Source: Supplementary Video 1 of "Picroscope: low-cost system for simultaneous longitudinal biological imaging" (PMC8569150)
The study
The authors build a low-cost, remotely controlled microscope from 3D-printed and off-the-shelf parts, with one small camera under each well of a 24-well plate, and try it on whole animals (frog, zebrafish, planaria) and on cultured human cells and organoids.

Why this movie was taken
It is an example of whole-organism imaging, listed as a developing zebrafish (Danio rerio). It accompanies a figure with a 48 hours post fertilization embryo; this is probably the same stage, but the file does not say so. No strain, mutation or drug treatment is stated. The imaging is brightfield with no fluorescent marker, so colours do not report any molecule. The main view shows one animal lengthwise; enlarged insets of parts of it are laid over the picture, at different positions in the first and last frames. Scale bar 0.5 mm, on the main view. No clock is printed, and the frame interval and total real time are not given.

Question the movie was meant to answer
What can this microscope show in a zebrafish embryo, and does anything move or change during the recording, and where?

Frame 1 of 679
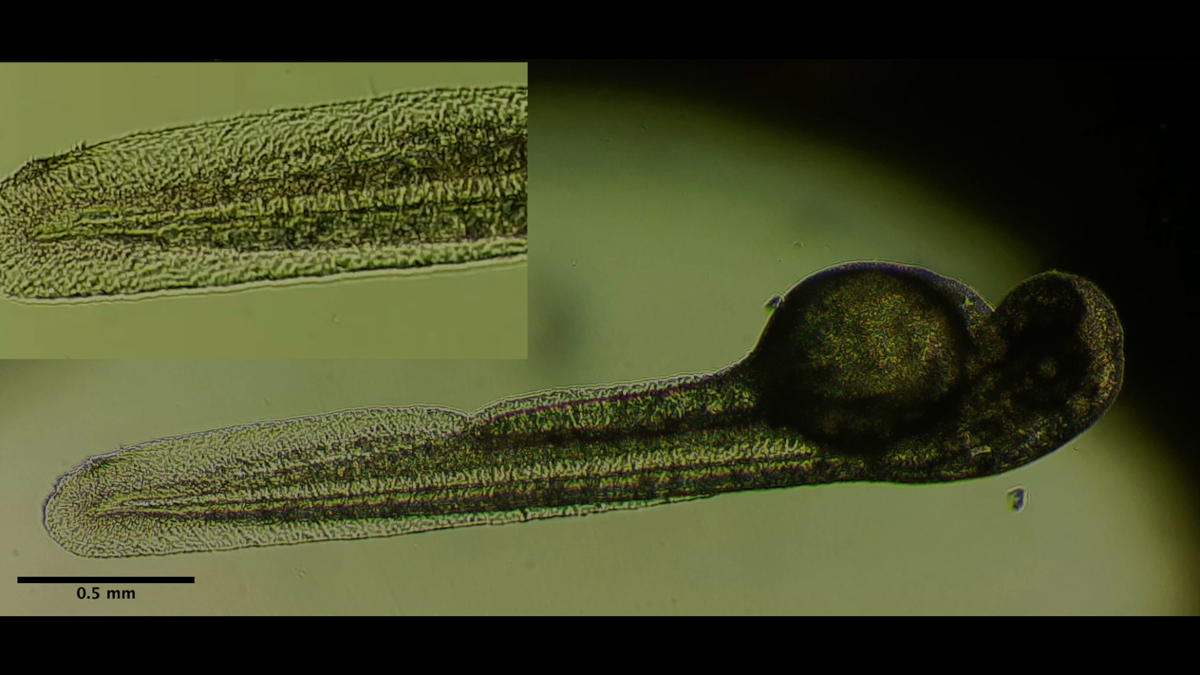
This is a living zebrafish embryo near the end of embryogenesis, when a fish still fed by its yolk already has a working body plan. It measures roughly 3 mm from head to tail tip, which fits about 48 hours post fertilization. No chorion surrounds the straightened trunk, so it has hatched or been dechorionated.

The embryo lies with its belly facing the upper side of the view. The large yolk ball sits behind the head and narrows into the yolk extension, which ends at a notch in the ventral outline, probably near the future vent. Beyond it, the tail is edged by a thin median fin fold. The lengthwise bands along the axis match notochord flanked by segmented muscle, and the inset enlarges their taper toward the tail tip.

At this age in other work, the heart, tucked between yolk and head, beats two to three times a second and drives blood out along the dorsal aorta and back through the caudal vein, while spinal circuits can trigger swimming. The recording can test whether such motion is resolvable, most easily in the thin tail; the thick yolk and the head, near the edge of the illumination, transmit little light. One still frame shows anatomy, but neither heartbeat nor flow yet.

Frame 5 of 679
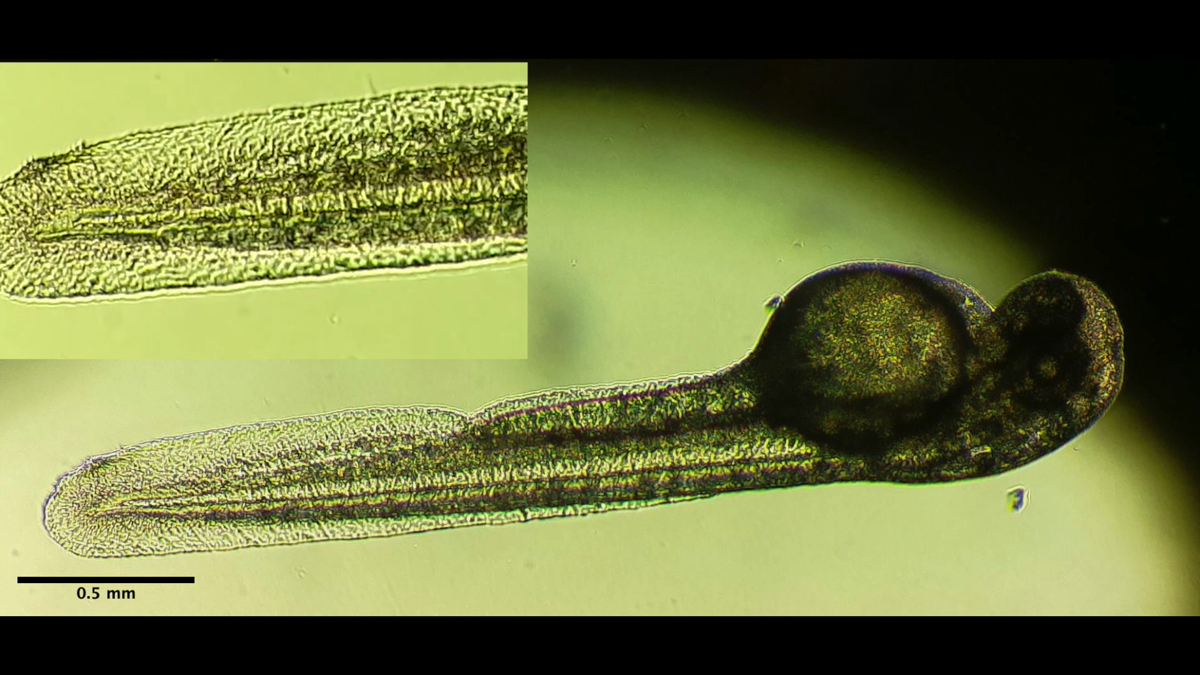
Blood is already circulating in the tail. Between these few frames the enlarged view reshuffles its fine texture along two lengthwise tracks on the belly side of the notochord, which meet in a loop short of the tail tip, while muscle and fin fold beside them barely change. That pattern fits blood cells streaming through the caudal artery and vein. The outlines of tail and fin fold stay put, so no swimming contraction occurred. The whole view, including empty water, brightens together, most likely a fade-in rather than tissue clearing or losing pigment.

The added light shows more of the front end. A small pale disc inside a dark patch of the head is probably the lens within the eye, whose retinal epithelium in other embryos is making melanin by this age. The thin-walled, translucent wedge between yolk and head is where the pericardial cavity should lie, making it the place to look for a heartbeat. The main view changes only in brightness, so the heart cannot be judged from it.

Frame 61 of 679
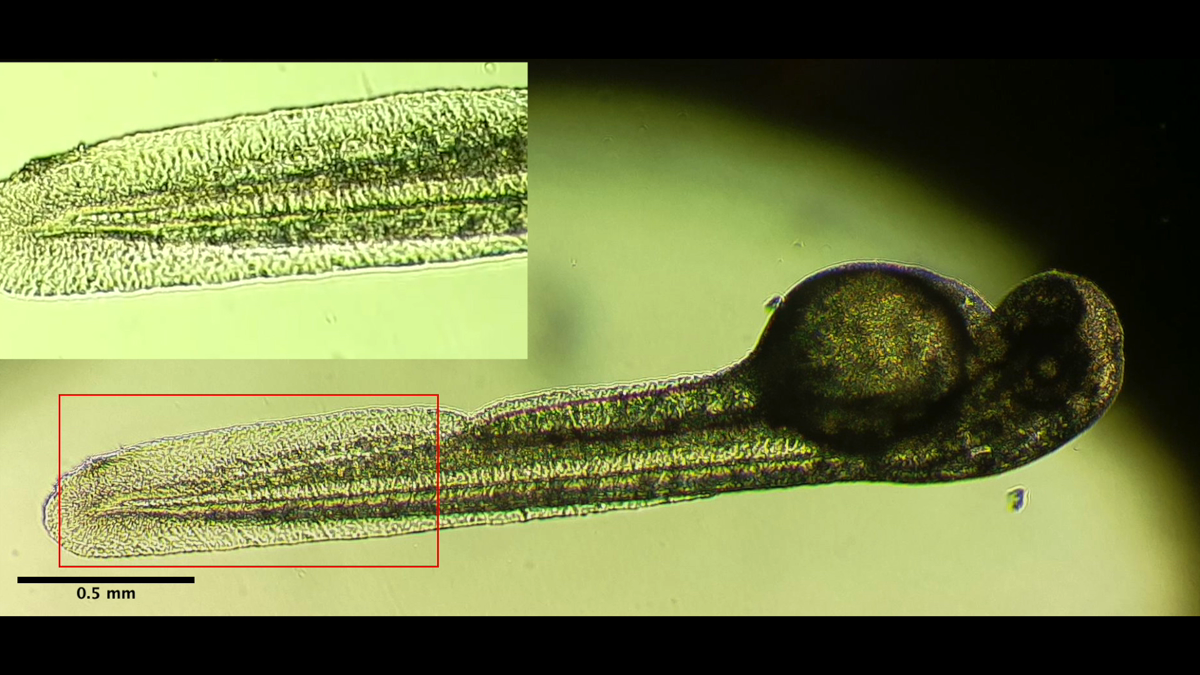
Blood keeps circulating through a tail that makes no visible swimming bend. Along two tracks on the belly side of the notochord the texture is replaced at every step, about three times more strongly than in neighbouring muscle. The track against the notochord is probably the caudal artery and the more ventral one the caudal vein; they join in a hairpin roughly 0.35 to 0.4 mm short of the fin tip, where arterial blood turns back toward the heart. Cells pass too densely to follow singly, so flow direction is not read here. The flow shows that the embryo is alive with a working heart.

Notochord, muscle and fin fold keep their arrangement in the enlargement, now marked as the tail from just short of its tip to just short of the notch near the vent. The fold's edge turns from a dark to a brighter line and the axial lines sharpen, which suggests changing focus or lighting rather than remodelling. Brightness swings across tissue and water alike, so no pigment change can be read. The main view does not share these swings and is a still picture, so only the enlargement reports motion.

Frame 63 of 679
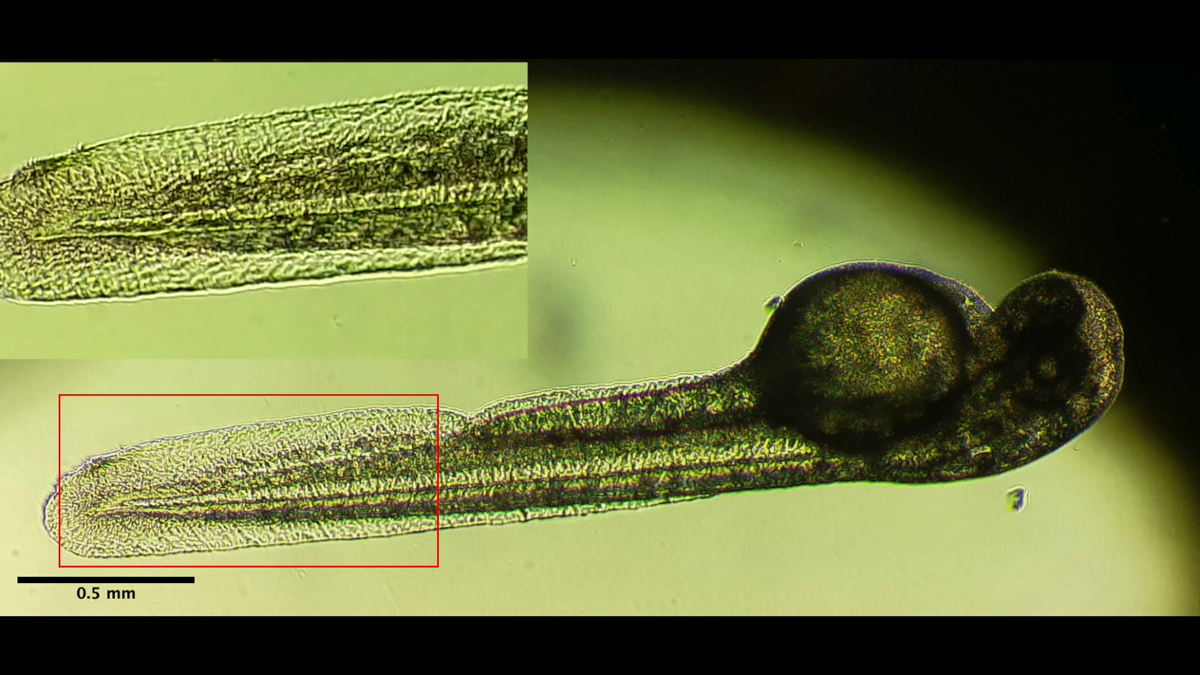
The tail makes no clear swimming movement over these two frames. Trunk muscle alternating from side to side would bend the tail, but the axis stays straight from the vent end to the tip. Both fin-fold edges sit slightly lower, by at most about 20 micrometres and unevenly, and specks in the surrounding water shift a little too. A change of focus or camera position is therefore the likeliest cause, though a slight roll of the tail cannot be excluded.

The fold's coarse cross-ridges give way to finer mottling and the muscle beside the notochord looks darker. Cells could hardly rearrange this broadly and then dim along with the water, so this supports the earlier reading of changing focus and lighting over remodelling or new pigment. Blood flow cannot be separated out across this one step, because the texture jumps in muscle and fin as much as along the caudal vessels; that says nothing about the flow having stopped. The main view is again unchanged, as a still would be.

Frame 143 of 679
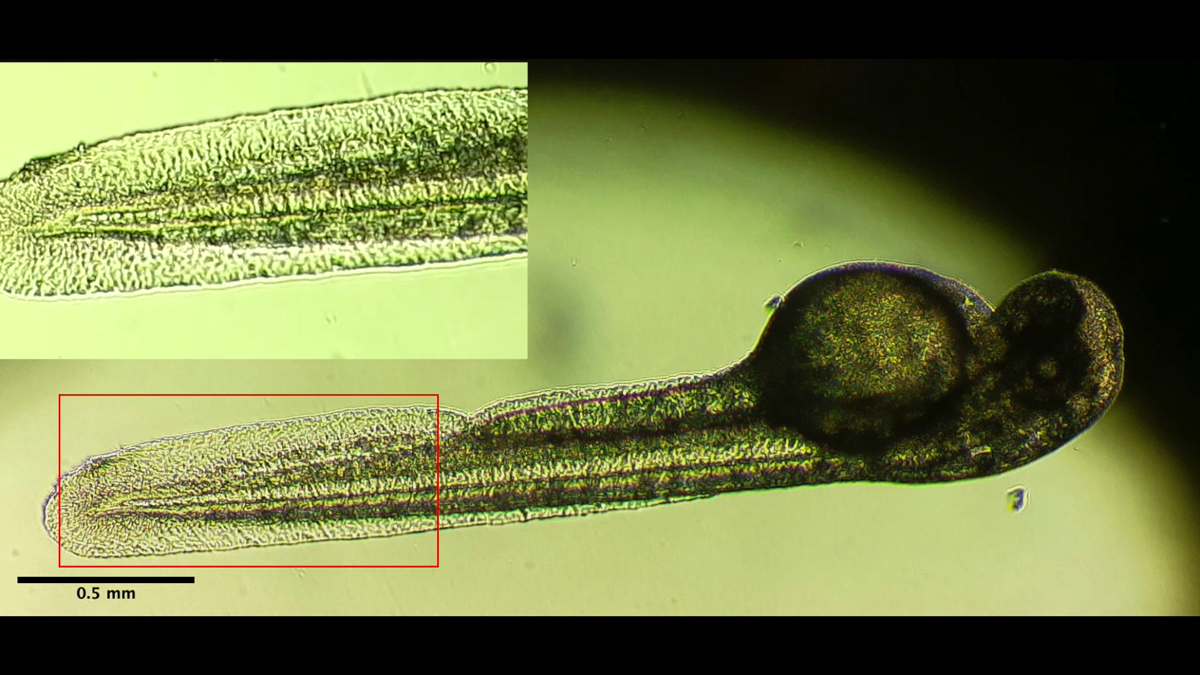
Blood flows through the tail throughout this interval while the tail itself holds one posture. The texture along the caudal artery and vein, and around the hairpin that joins them, is renewed at every step about three times more strongly than in the adjacent muscle, as passing blood cells would do. Faint activity also branches from the artery toward the back, probably intersegmental vessels. The embryo is therefore alive. The notochord stays straight and the small ruffle on the ventral fin-fold margin keeps its place; muscle at rest or under anaesthetic would look this way, but no drug is stated.

The fold's coarse cross-ridges return after the finer mottling of frame 63, which favours changing focus or lighting over epidermal remodelling. The ridges run from the axis toward the margin, as the collagen-rich actinotrichia that stiffen larval fins do in other work, but they are probably largely uneven skin refracting light.

The near-whiteout before this frame involves water and tissue together and then reverses, so it reports exposure, not tissue clearing. From about frame 83 the tail repeats the opening frames exactly, so these are partly the same moments of flow.

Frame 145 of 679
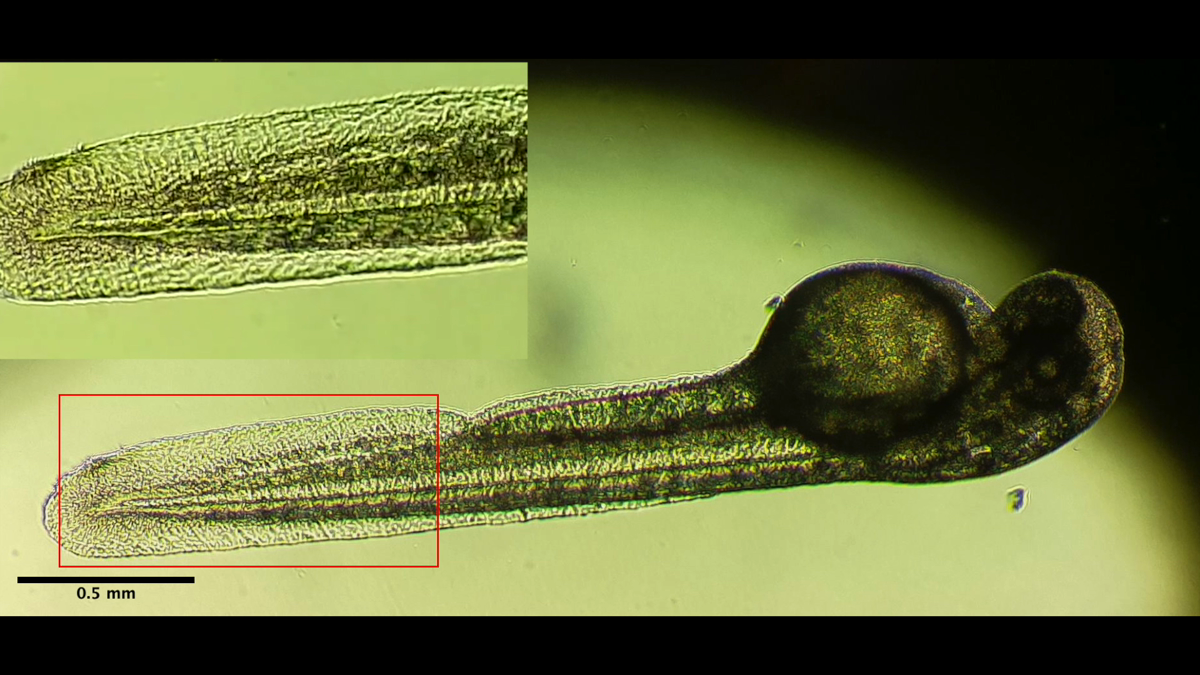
The tail again makes no swimming movement: the notochord's two borders stay straight and converge at the same point near the tip, and the ruffle on the ventral fin fold stays with them. What changes is which tissue structure shows. At once the fold's coarse cross-ridges give way to finer mottling, and the muscle beside the notochord looks darker and more lengthwise in grain, while the surrounding water dims too.

The tail now looks identical to frame 63, down to its fine texture and presumably to the same blood cells in the caudal vessels. Living blood would not return to the same arrangement, so the clip has restarted rather than the tail having changed. The two appearances are probably two depths of a layered tail, skin and deeper muscle, and their recurrence adds no independent evidence about the epidermis. The dorsal fold edge shifts outward by roughly 15 micrometres, more than the notochord tip or ruffle, which the return to an earlier focus could explain.

Blood flow cannot be read across the restart itself, because everything jumps together, although it was clear in the steps leading up to it.

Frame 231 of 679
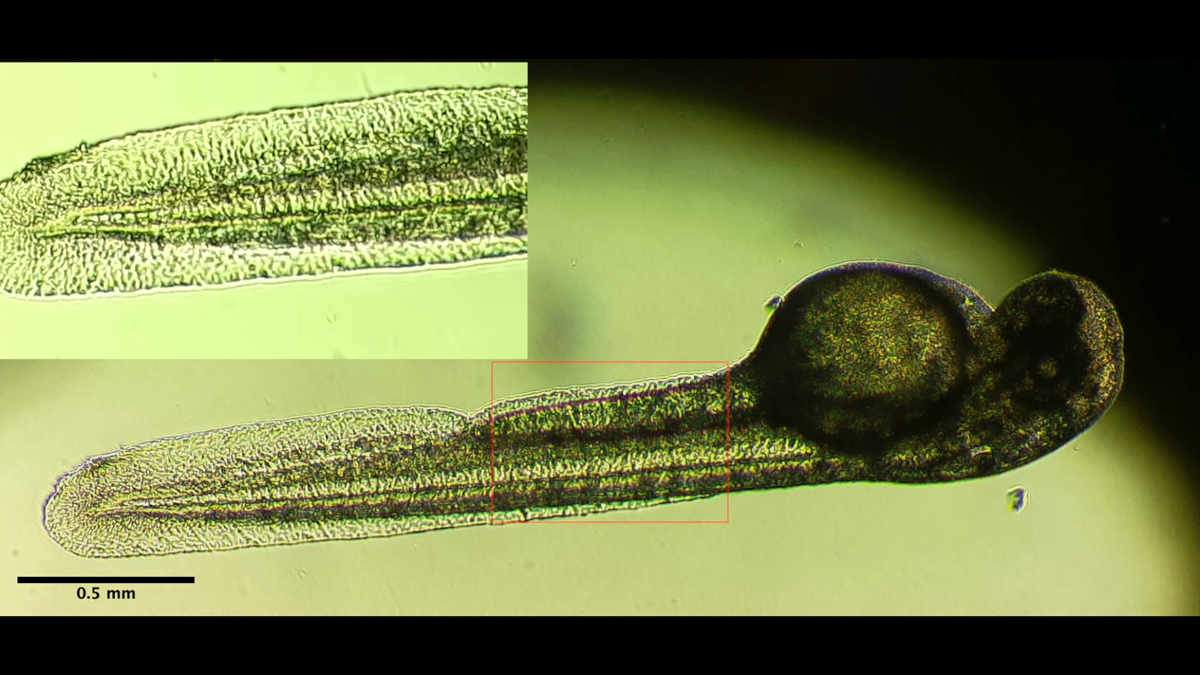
Blood continues to stream through the tail's artery-vein loop, while the notochord keeps its taper and the ruffle on the ventral fin fold holds its place, so there is again no swimming bend. The vessel tracks change about three times more than muscle from step to step. Up to about frame 223 this is the previous pass shown again, so it confirms the flow without adding a new stretch of it; the last few frames are not exact copies of any compared earlier frame, and the loop is active there too.

Different tissue layers come into view gradually. The fin fold passes from fine mottling to coarse cross-ridges, while a row of small bright compartments appears between the notochord's borders near the tip. These are probably notochord cells, whose fluid-filled vacuoles stiffen the axis in other zebrafish work; they became resolvable, and this does not show vacuoles inflating.

The dorsal fold edge moves back by about the 15 micrometres it shifted earlier, favouring refocusing over a roll. Brightening again involves water and tissue together, then reverses. The marker now moves to the trunk beside the yolk extension, though the enlargement still shows the tail.

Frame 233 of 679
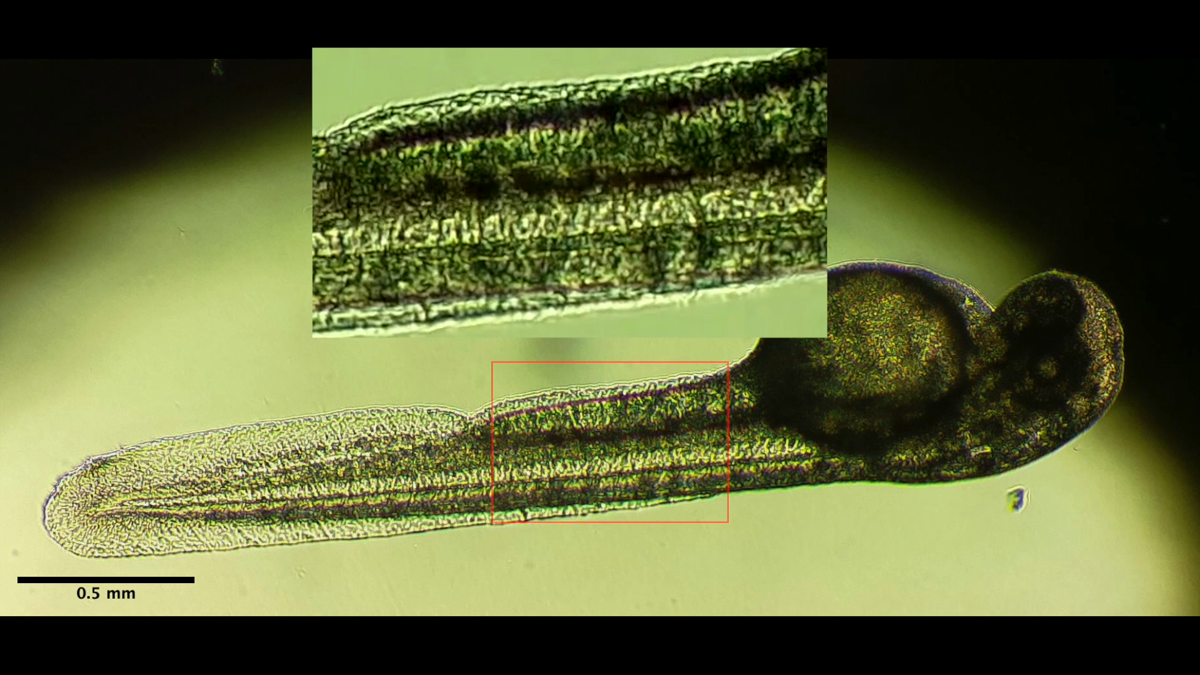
The embryo does not change posture here; the enlargement has moved from the tail to the trunk just ahead of the vent, so the abrupt new appearance is a different body region, not development.

In this region the trunk still carries its yolk supply. The yolk extension probably forms the mottled band on the belly side, edged by a thin preanal fin fold. Deeper in, the notochord probably forms the paler, cross-barred band, with muscle and spinal cord on its back side. The dark patches between yolk extension and notochord may be melanophores, which line up there in other embryos of this age, or simply overlapping thick tissue; brightfield darkness alone cannot decide.

The dorsal aorta and posterior cardinal vein should run through that same zone, making it the place to look for moving blood cells. This first trunk view establishes anatomy only; neither flow nor muscle contraction can yet be judged.

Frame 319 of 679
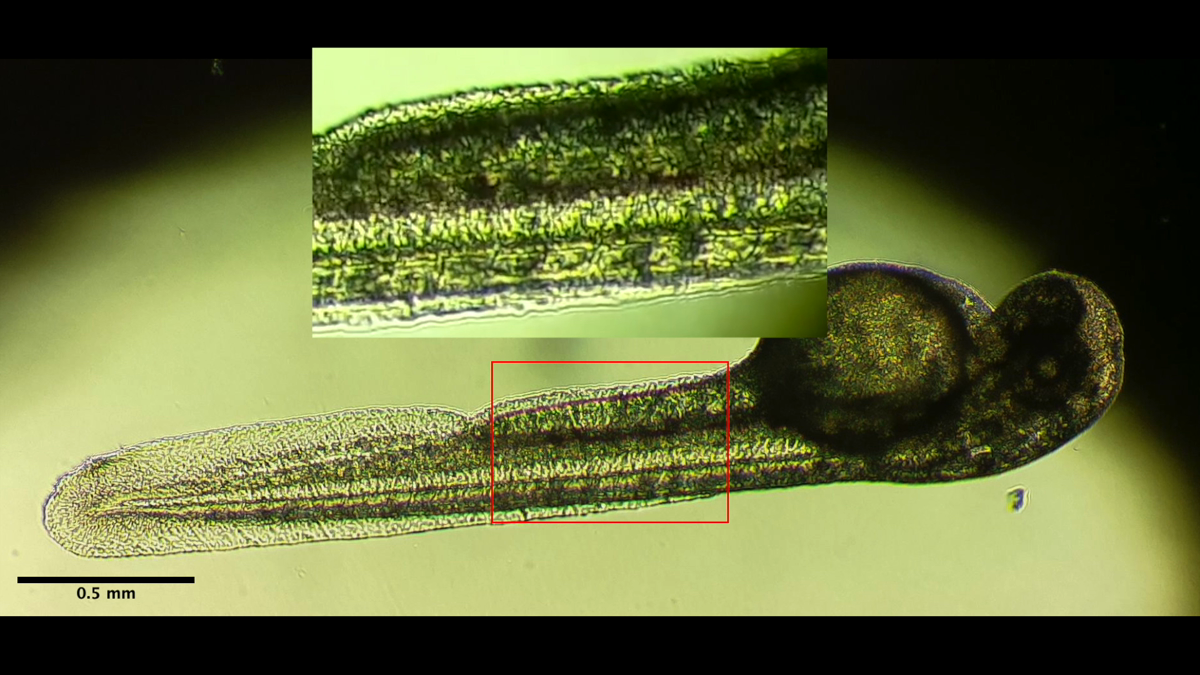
Blood streams along the trunk while its muscle shows no contraction. A narrow line between notochord and yolk extension changes at every step, three to four times more than the back muscle; it matches the course of the dorsal aorta and posterior cardinal vein, and toward the vent it splits into two tracks, as the artery and vein should. The back and belly outlines keep their gentle taper, and two dark patches on the back side of the notochord keep their spacing, where shortening segments should draw such landmarks together.

What changes gradually is which tissue is resolved. Lengthwise streaks emerge on the back side, probably muscle fibres, though spinal cord tracts may lie there too, while the notochord's cross-bars break into finer mottling and the dark line along the yolk extension fades. Near the end, water beside the back goes almost black while water beside the belly brightens, then partly recovers. Uneven lighting, probably with a focus change, explains this better than fibre growth or yolk use.

Beside the vessels some darkness fades, but a small spot persists and does not flicker with the blood. Some of the darkness was probably refraction; the spot could be a melanophore.

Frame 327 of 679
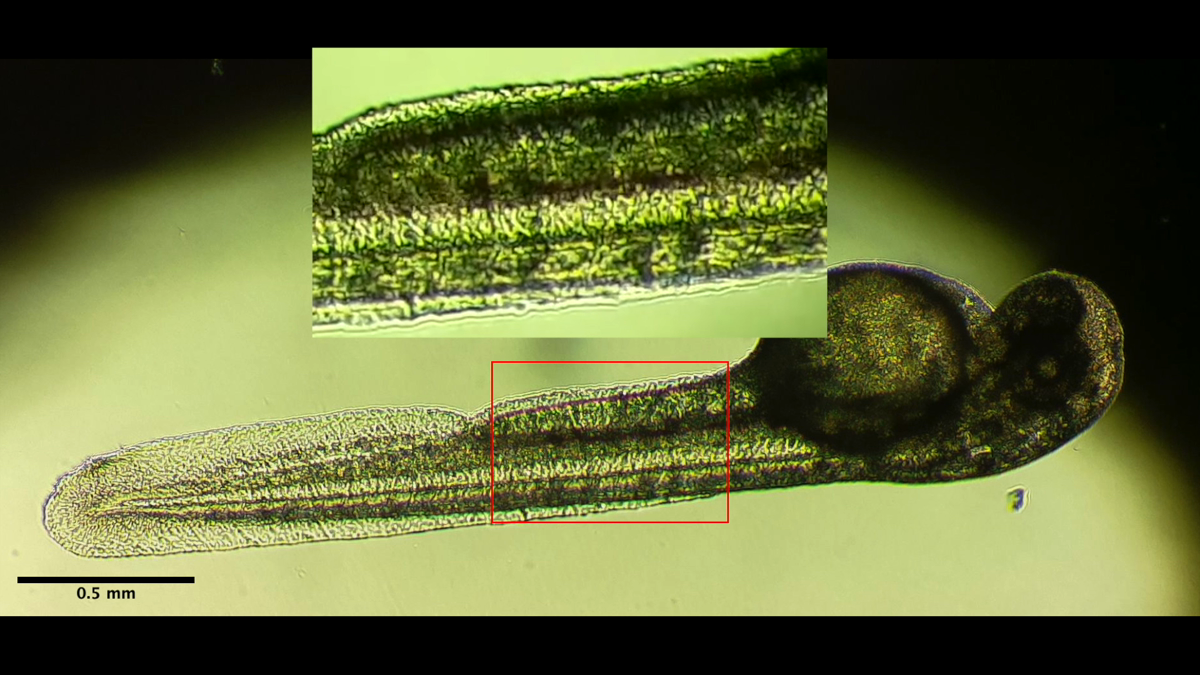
The trunk again shows no muscle contraction, but blood goes on moving through it: the line of vessels between notochord and yolk extension changes about three times more than the back muscle over these few frames. The two dark patches on the back side of the notochord stay about 60 micrometres apart, and the fin-fold margins keep their line. These patches persist while the lighting around them changes, so they are probably real structures. Their spacing is not far from the length of one muscle segment at this age in other work, so they could be segment boundaries, although melanophores remain possible.

Other tissue features reverse. The notochord's cross-bars partly return, most clearly toward the vent, and the lengthwise streaks on its back side become shorter and more broken as the dark water beside the back brightens again within a few frames. Muscle fibres would not grow and then fragment this way, so the streaks' prominence depended on lighting or focus, even if real fibres lie beneath.

The small dark spot beside the vessels stays put while the blood texture around it changes, as a fixed pigment cell would.

